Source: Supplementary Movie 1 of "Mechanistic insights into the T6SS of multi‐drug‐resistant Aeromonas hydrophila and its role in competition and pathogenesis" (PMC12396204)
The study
The authors characterise the Type VI secretion system (T6SS), a contractile machine that can inject effector proteins into other cells, in AH54, a multi-drug-resistant clinical isolate of the bacterium A. hydrophila.

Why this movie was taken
It is part of the basic description of the T6SS in AH54, with no prey cells added. The chromosomal vipA gene was replaced by a vipA_sfGFP fusion. VipA is a subunit of the T6SS contractile sheath, so the fluorescence reports where this sheath protein is. The bacteria were grown in LB at 28°C and imaged by confocal microscopy on an agarose-LB pad. One panel, shown in grey; it appears to be the GFP channel only, although the caption says phase images were also acquired. The stated interval is 30 s; the file has 14 frames. A number without a unit is printed top left (0 in the first frame, 8 in the last usable frame); its meaning is unsure. A white arrow marks a spot chosen by the authors. Scale bar 5 µm.

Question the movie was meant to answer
Where is VipA-sfGFP in the cells under standard laboratory conditions, and does its distribution change over time?

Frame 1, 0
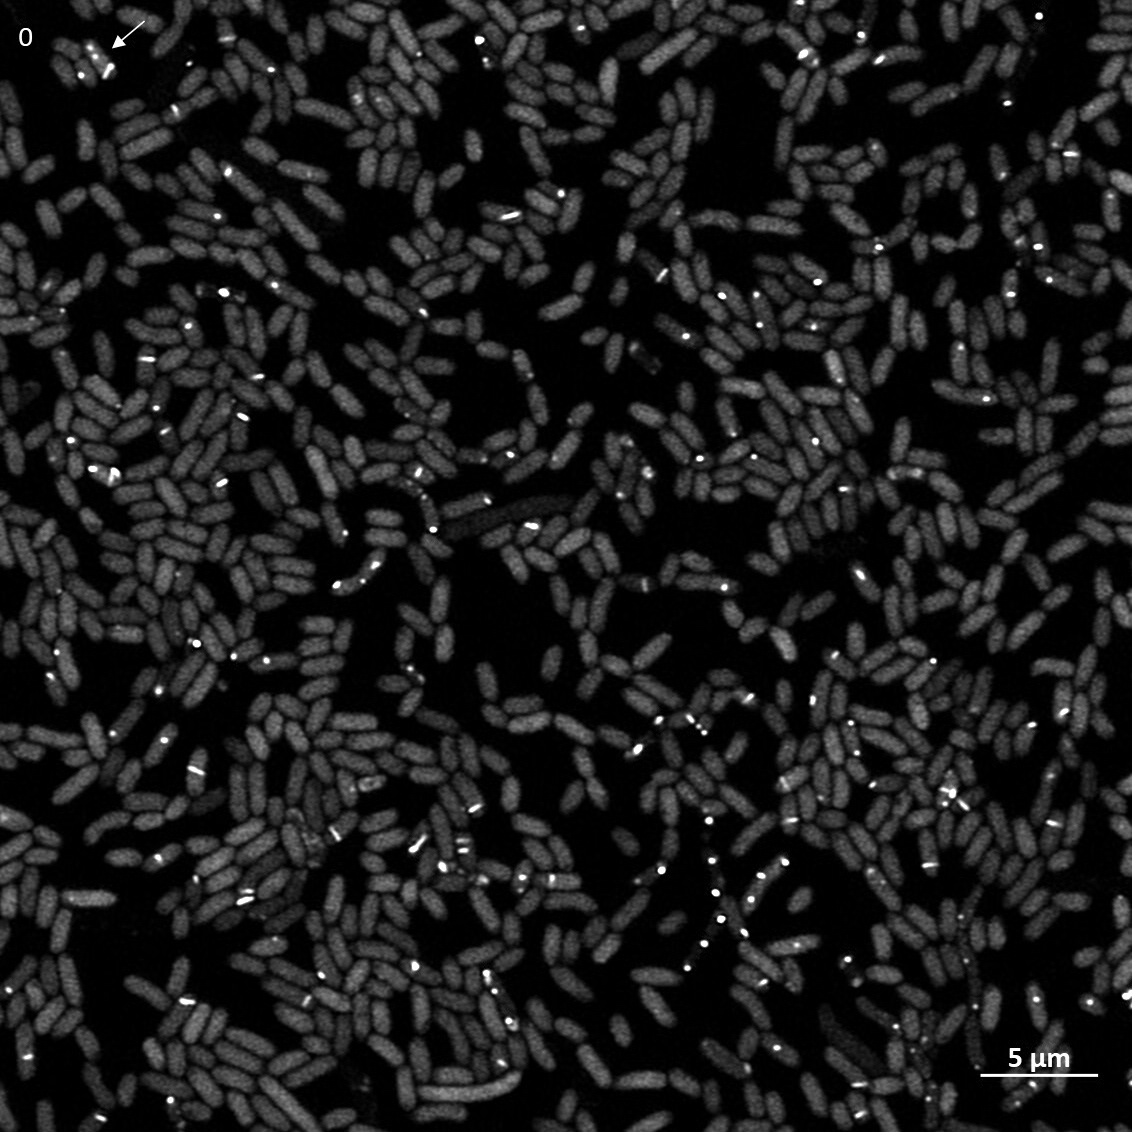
The subject is a crowded monolayer of *A. hydrophila* AH54 siblings, each able to build a contractile nanomachine. From work on other T6SSs, a membrane-anchored baseplate nucleates an Hcp tube tipped by a VgrG-PAAR spike, and VipA and VipB polymerise around that tube as a long, extended sheath. The sheath contracts within milliseconds, driving tube, spike and effectors outward; the ATPase ClpV then dismantles the contracted sheath and returns its subunits to the cytoplasm. VipA-sfGFP therefore reports both free subunits and assembled sheath. With no prey present, the movie asks whether AH54 builds sheaths spontaneously and turns them over.

At this moment most cells hold VipA as a diffuse cytoplasmic pool, so the protein is made almost everywhere, while a minority have concentrated it into bright structures. Some of these are bars lying across the cell's short axis, as expected of extended sheaths spanning the cytoplasm. Others are compact foci, which could be contracted sheaths, new assemblies, sheaths seen end-on or aggregates; one frame cannot separate these. A few cells have very little diffuse signal, and some rows of bright foci have almost no cell body around them, probably damaged or lysed cells whose spots need not be working machines. The arrowed cluster contains several bright structures close together.

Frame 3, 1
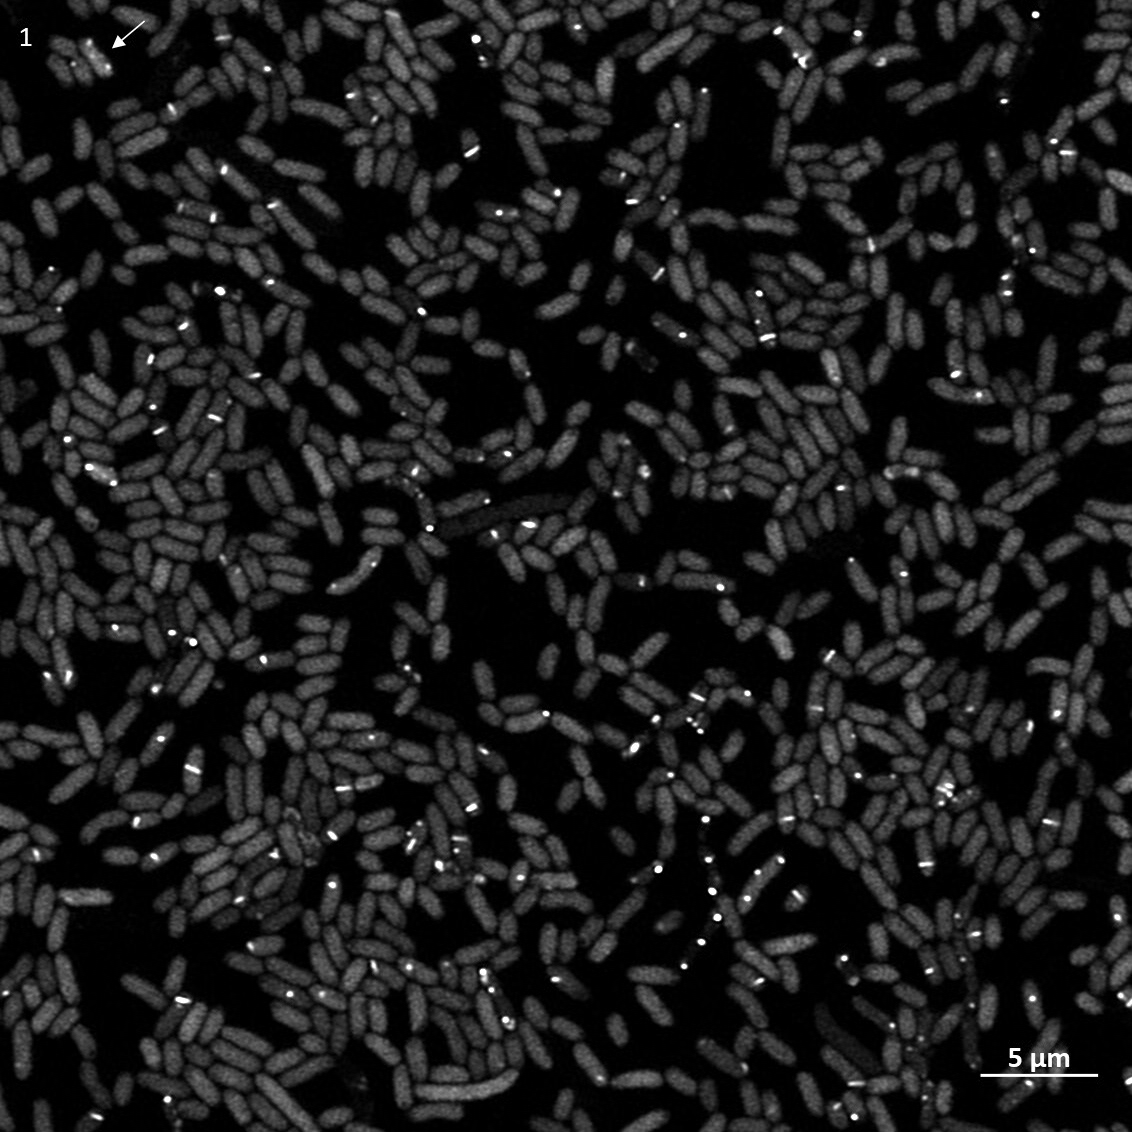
Individual cells are now turning their T6SS sheaths over, each on its own schedule. In the close-up group, one VipA focus lengthens into a bar across its cell and persists, consistent with a sheath polymerising from one side of the envelope to the other. Other cells gain a bar from diffuse VipA alone, and at least two sheaths first lengthen and then shorten to a compact spot, as expected if they fired. Contraction itself is far too fast for this sampling, so firing and effector release are inferred.

The arrowed cells show the same signature: a transverse bar of about 0.75 µm holds for one interval, then is only a 0.4 µm spot, while neighbouring foci fade. That cell's diffuse pool was already unusually bright and rises only slightly, so it fits returning subunits, presumably through ClpV, but does not prove it. Cells barely grow meanwhile, so recycling is likelier than new synthesis. Some bars remain extended, suggesting that a completed sheath can wait before contracting. The spots in rows with almost no cell body hardly change, supporting inert remnants or aggregates there.

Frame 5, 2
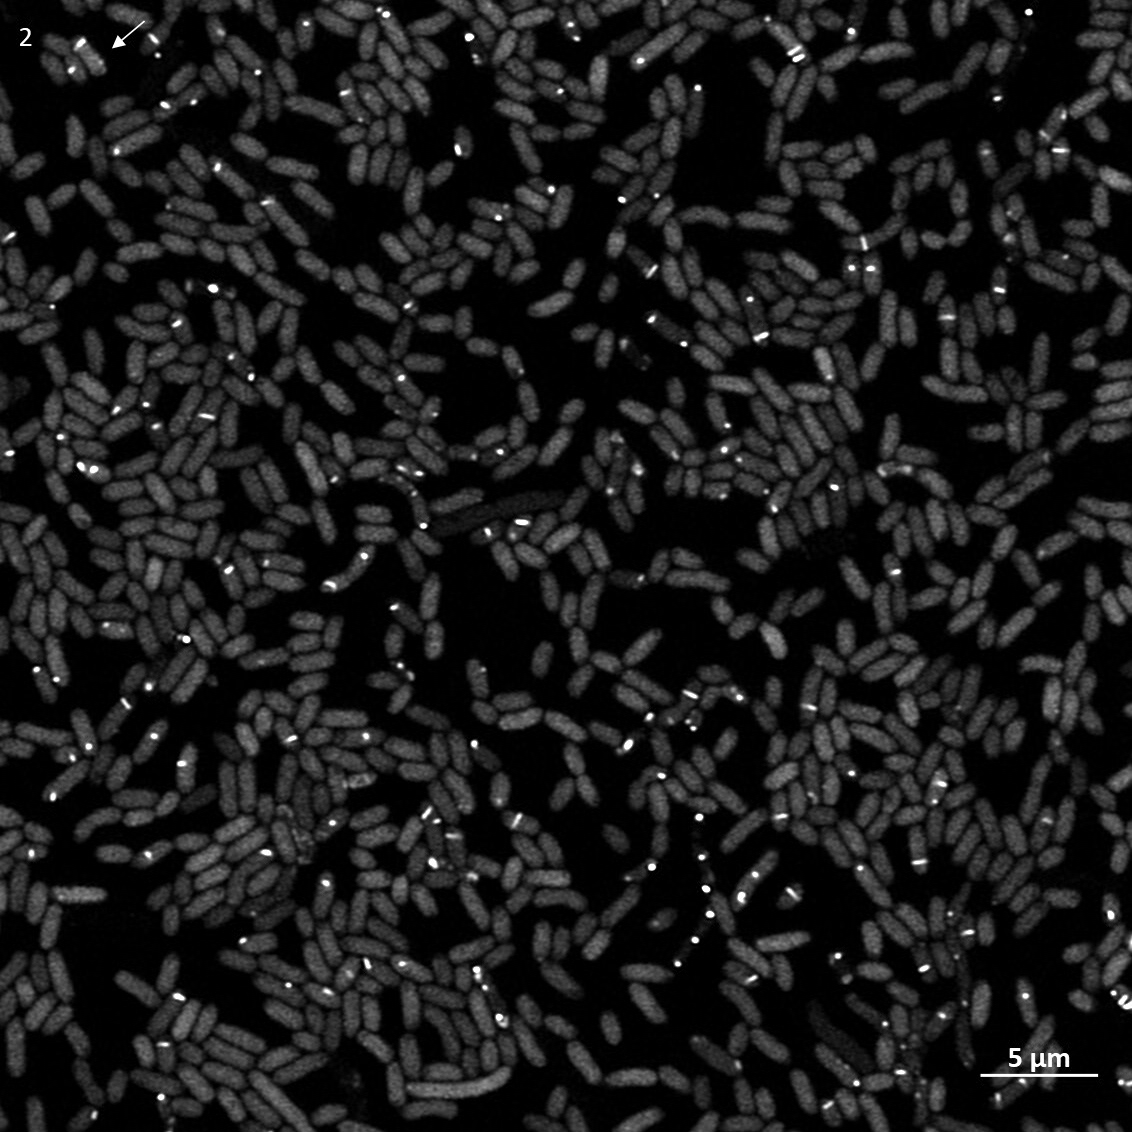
The T6SS now shows most of its cycle in single cells, though the pieces come from different cells. In one cell of the close-up group, a cell-spanning sheath shortens, then disappears, fitting firing followed by disassembly, probably by ClpV, in about a minute if the stated interval holds. In another, a VipA focus lengthens into a bar across the cell, as expected of polymerisation from an envelope-anchored baseplate. A third loses a large, bright structure and is left diffusely bright, supporting recycling of subunits into the cytoplasm.

The arrowed cells rebuild: after losing most of their puncta, they carry a new bar and foci, including a bar in the persistently bright cell, so its pool probably remains assembly-competent. One cell near the top of the field now holds two parallel bars, so a single cell can run more than one machine.

Several other sheaths stay extended throughout, strengthening the idea that assembly does not immediately trigger contraction. The spots in the nearly empty row again persist.

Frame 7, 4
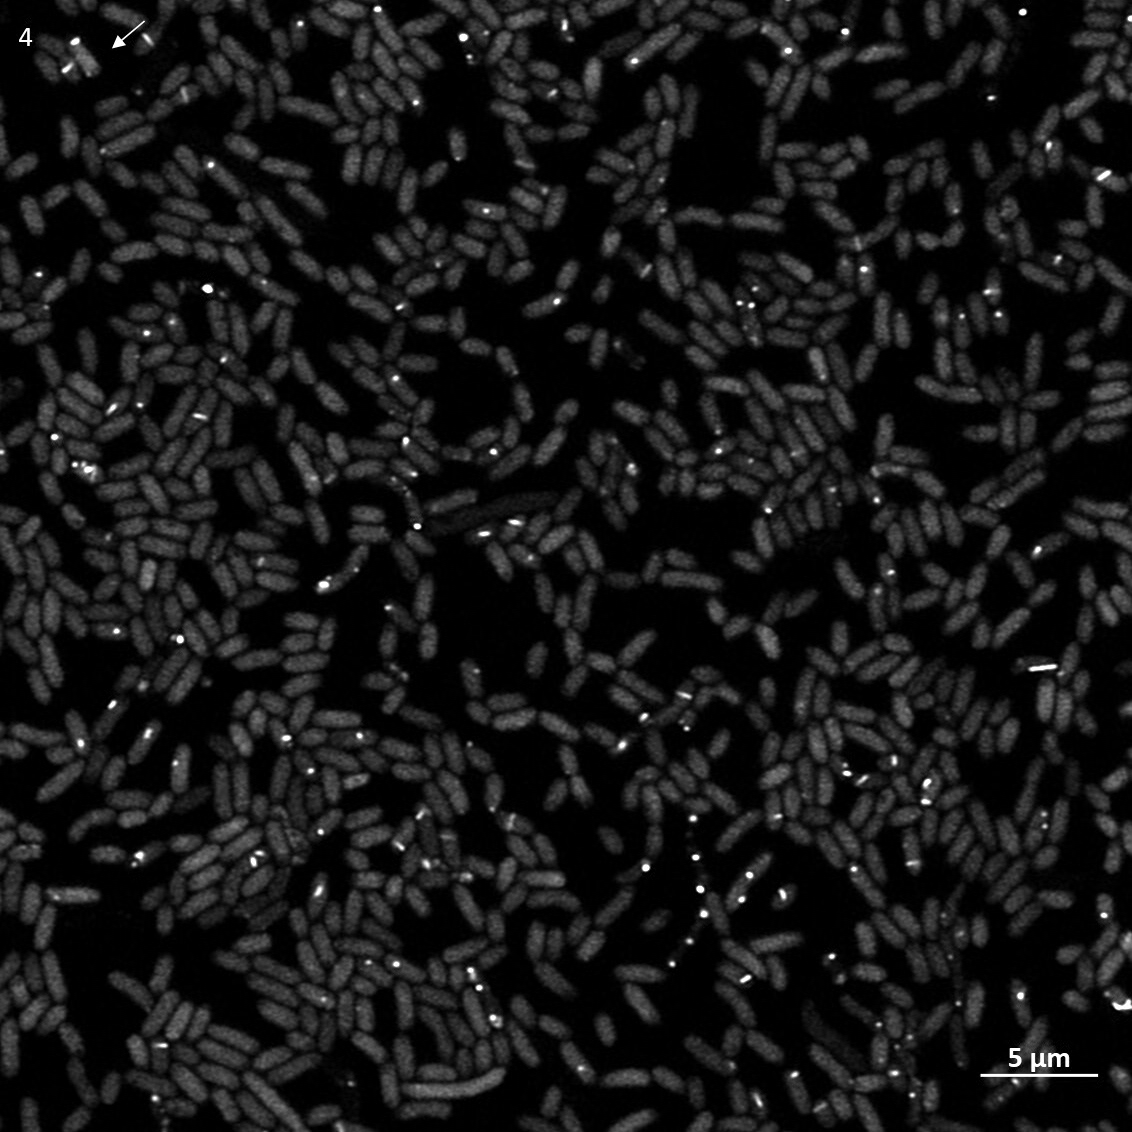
The T6SS sheath now shows its link to the cytoplasmic pool within one cell. A cell toward the edge of the close-up group starts with only diffuse VipA, gains a short bar at one pole, then extends it along its long axis to roughly 1.2 µm while the rest of its cytoplasm darkens. Relative to the whole field, that cytoplasm loses almost half its signal, so polymerisation is probably drawing down existing subunits. Lying lengthwise lets this sheath outgrow the transverse ones, suggesting that the opposite envelope usually limits length, as in *V. cholerae* (PMC5511345), though pool size may also matter.

In the tight central group a bar gives way to diffuse brightness while a small focus remains, then two bright structures return, as expected if released VipA is reused at a site that stays armed.

The cell with two parallel sheaths retains just one compact spot, consistent with firing and disassembly. Many transverse bars fade without visibly shortening, but even two of the inert spots in the nearly empty row lose about 40% at the same moment, so a change of focus probably explains many of these fades. The row itself remains.

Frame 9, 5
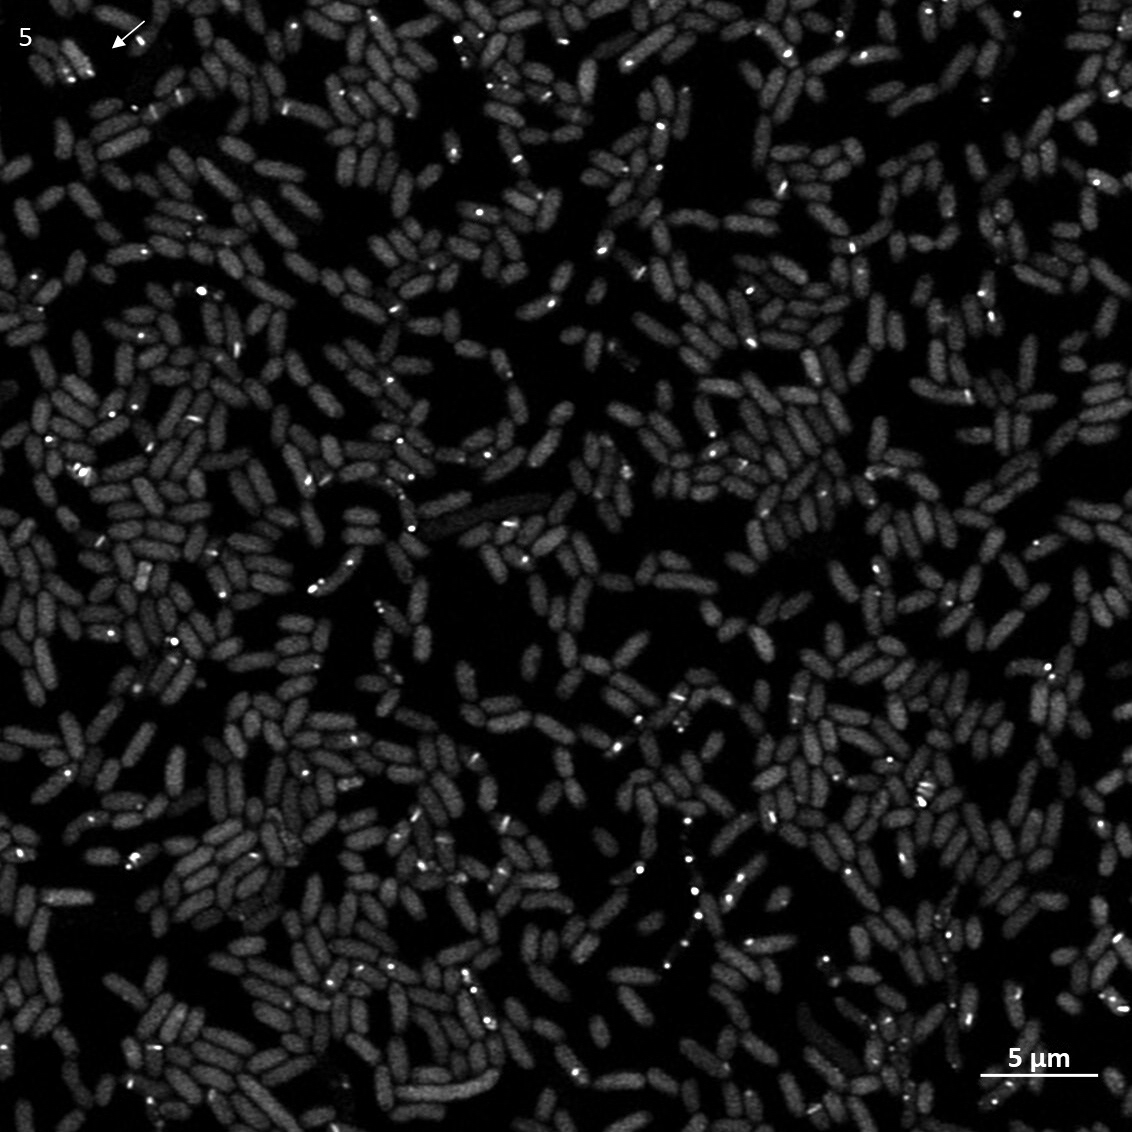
The long lengthwise sheath now probably fires and is taken apart. From about 1.2 µm it first shortens to roughly 0.8 µm, then becomes a compact spot at the pole where it was first built, so its anchor is probably there. Contraction alone should leave a stubby rod (about half length in *V. cholerae*, PMC5511345), so the further loss suggests disassembly, probably by ClpV. The cytoplasm that had darkened begins to brighten, regaining about a quarter of its lost signal, which supports a reversible but gradual exchange between sheath and pool.

A small cell in the close-up group follows a similar path: its short, bright rod becomes one spot, then little more than diffuse VipA. Another cell extends a focus into a bar and loses most of it within about a minute, so some sheaths wait far less than others.

Assembly continues too: the tight central group goes from small foci to a stack of near-parallel bars within about one cell length, probably several machines in one cell. The arrowed cells lose a bar at one pole and a mid-cell rod, and gain spots at the opposite pole. The nearly empty row again keeps its spots.

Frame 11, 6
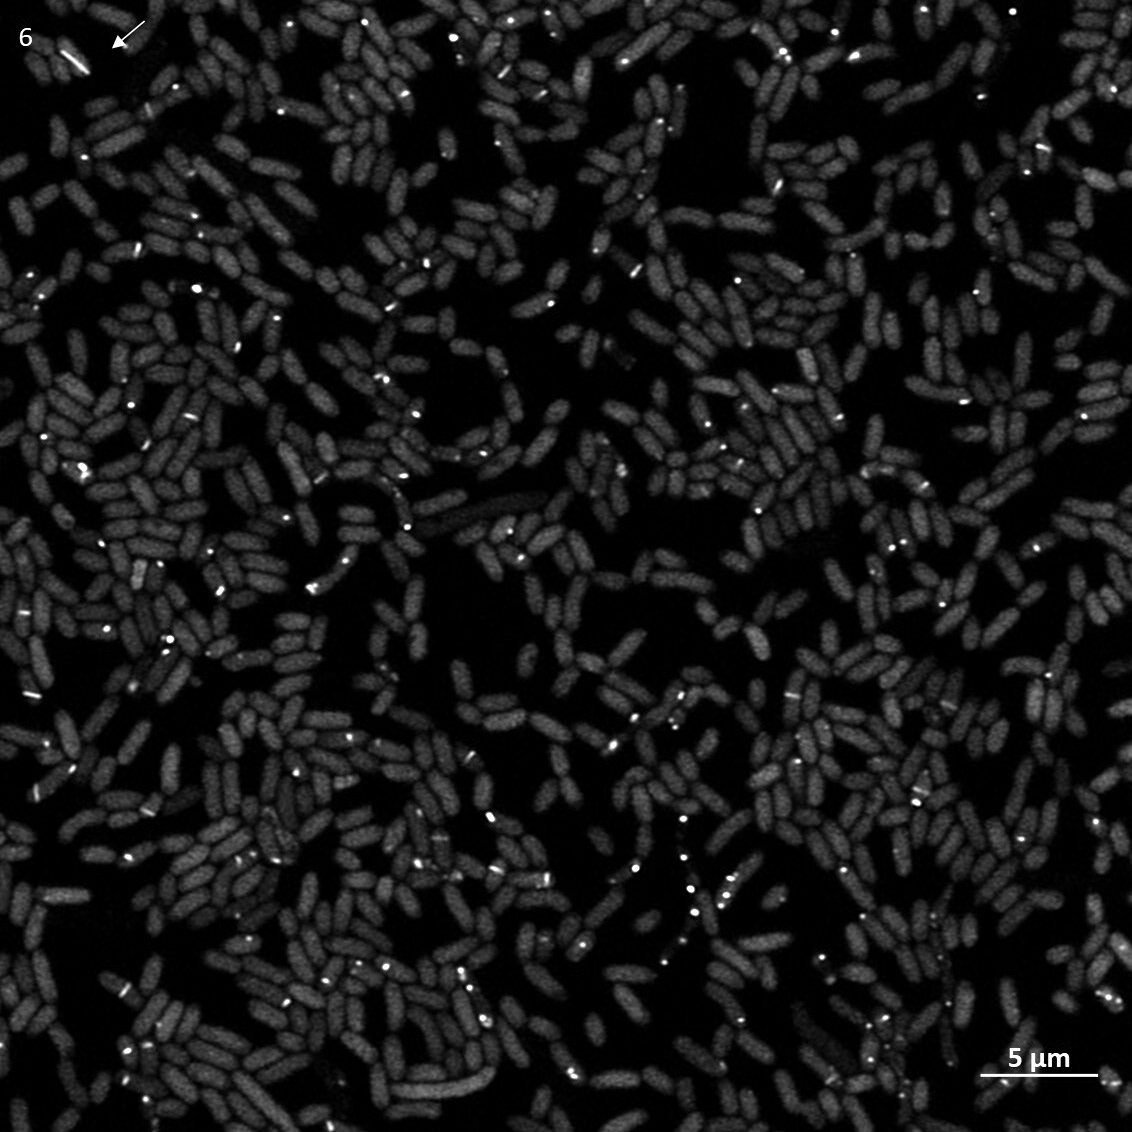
In one of the arrowed cells, VipA now polymerises into the longest sheath noted so far. With only spots and a bright cytoplasm at first, the cell builds a bar along its long axis, starting beside a spot at one pole, then extends it away from that pole to about 1.6 µm, roughly four-fifths of the cell's length. Its diffuse VipA falls by about a third, toward the level of neighbouring cells, so this large pool probably fed the sheath. This supports the idea that lengthwise assembly escapes the limit set by the opposite envelope, and that a large pool helps.

Elsewhere turnover continues unsynchronised. The central stack loses most of its bars, leaving one transverse sheath and a compact spot, so neighbouring machines need not fire together. In the close-up group, one bar shrinks to a focus and then to faint remnants, as expected of contraction followed by disassembly, while another cell assembles a thin bar from diffuse VipA. A nearby transverse sheath stays extended, and the nearly empty row keeps its spots.

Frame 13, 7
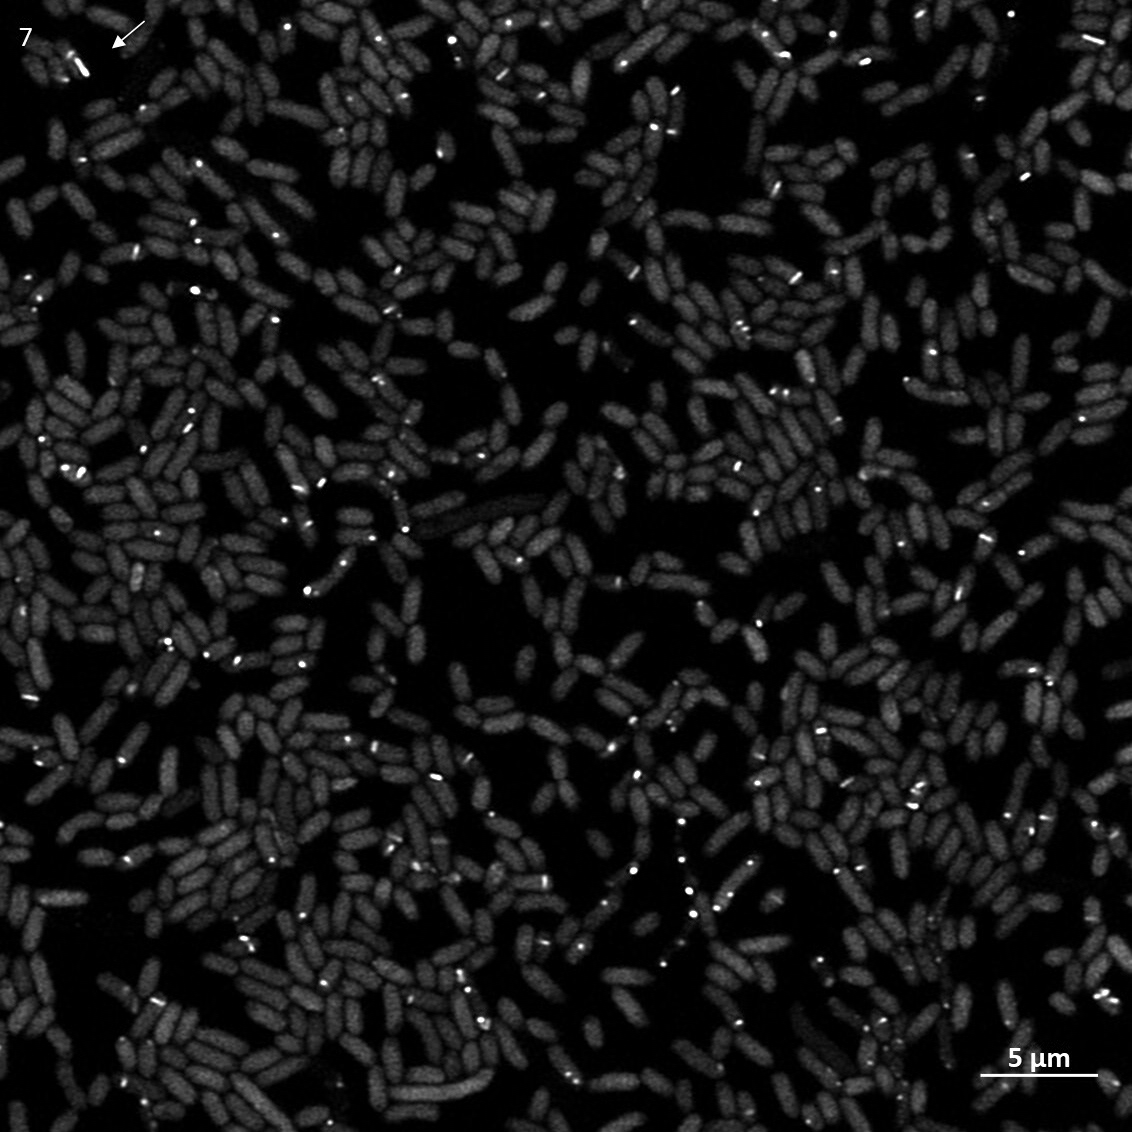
The longest sheath has probably fired. In the arrowed cell it first stays near 1.6 µm, then becomes a rod of roughly 1 µm that looks thicker and brighter and keeps the polar end from which it grew, with small spots nearby. That fits contraction toward an envelope anchor, which packs the same VipA into a shorter, wider sheath, and enough rod remains to suggest that disassembly has barely begun.

Two close-up cells show the same signature at smaller scale. Each goes from a thin, dim transverse sheath to a short, bright rod, then to a faint trace or smudge in otherwise diffuse VipA. Contraction and much of the clearance, presumably by ClpV, can therefore fit within about a minute, although a weaker focus at the end, which also dims one inert spot, exaggerates the loss.

The central stack rebuilds several near-parallel sheaths, then returns to short, bright rods, so this site re-arms quickly, perhaps by reusing baseplates or subunits. Elsewhere one cell assembles a transverse bar from diffuse VipA, while the nearly empty row keeps its spots.

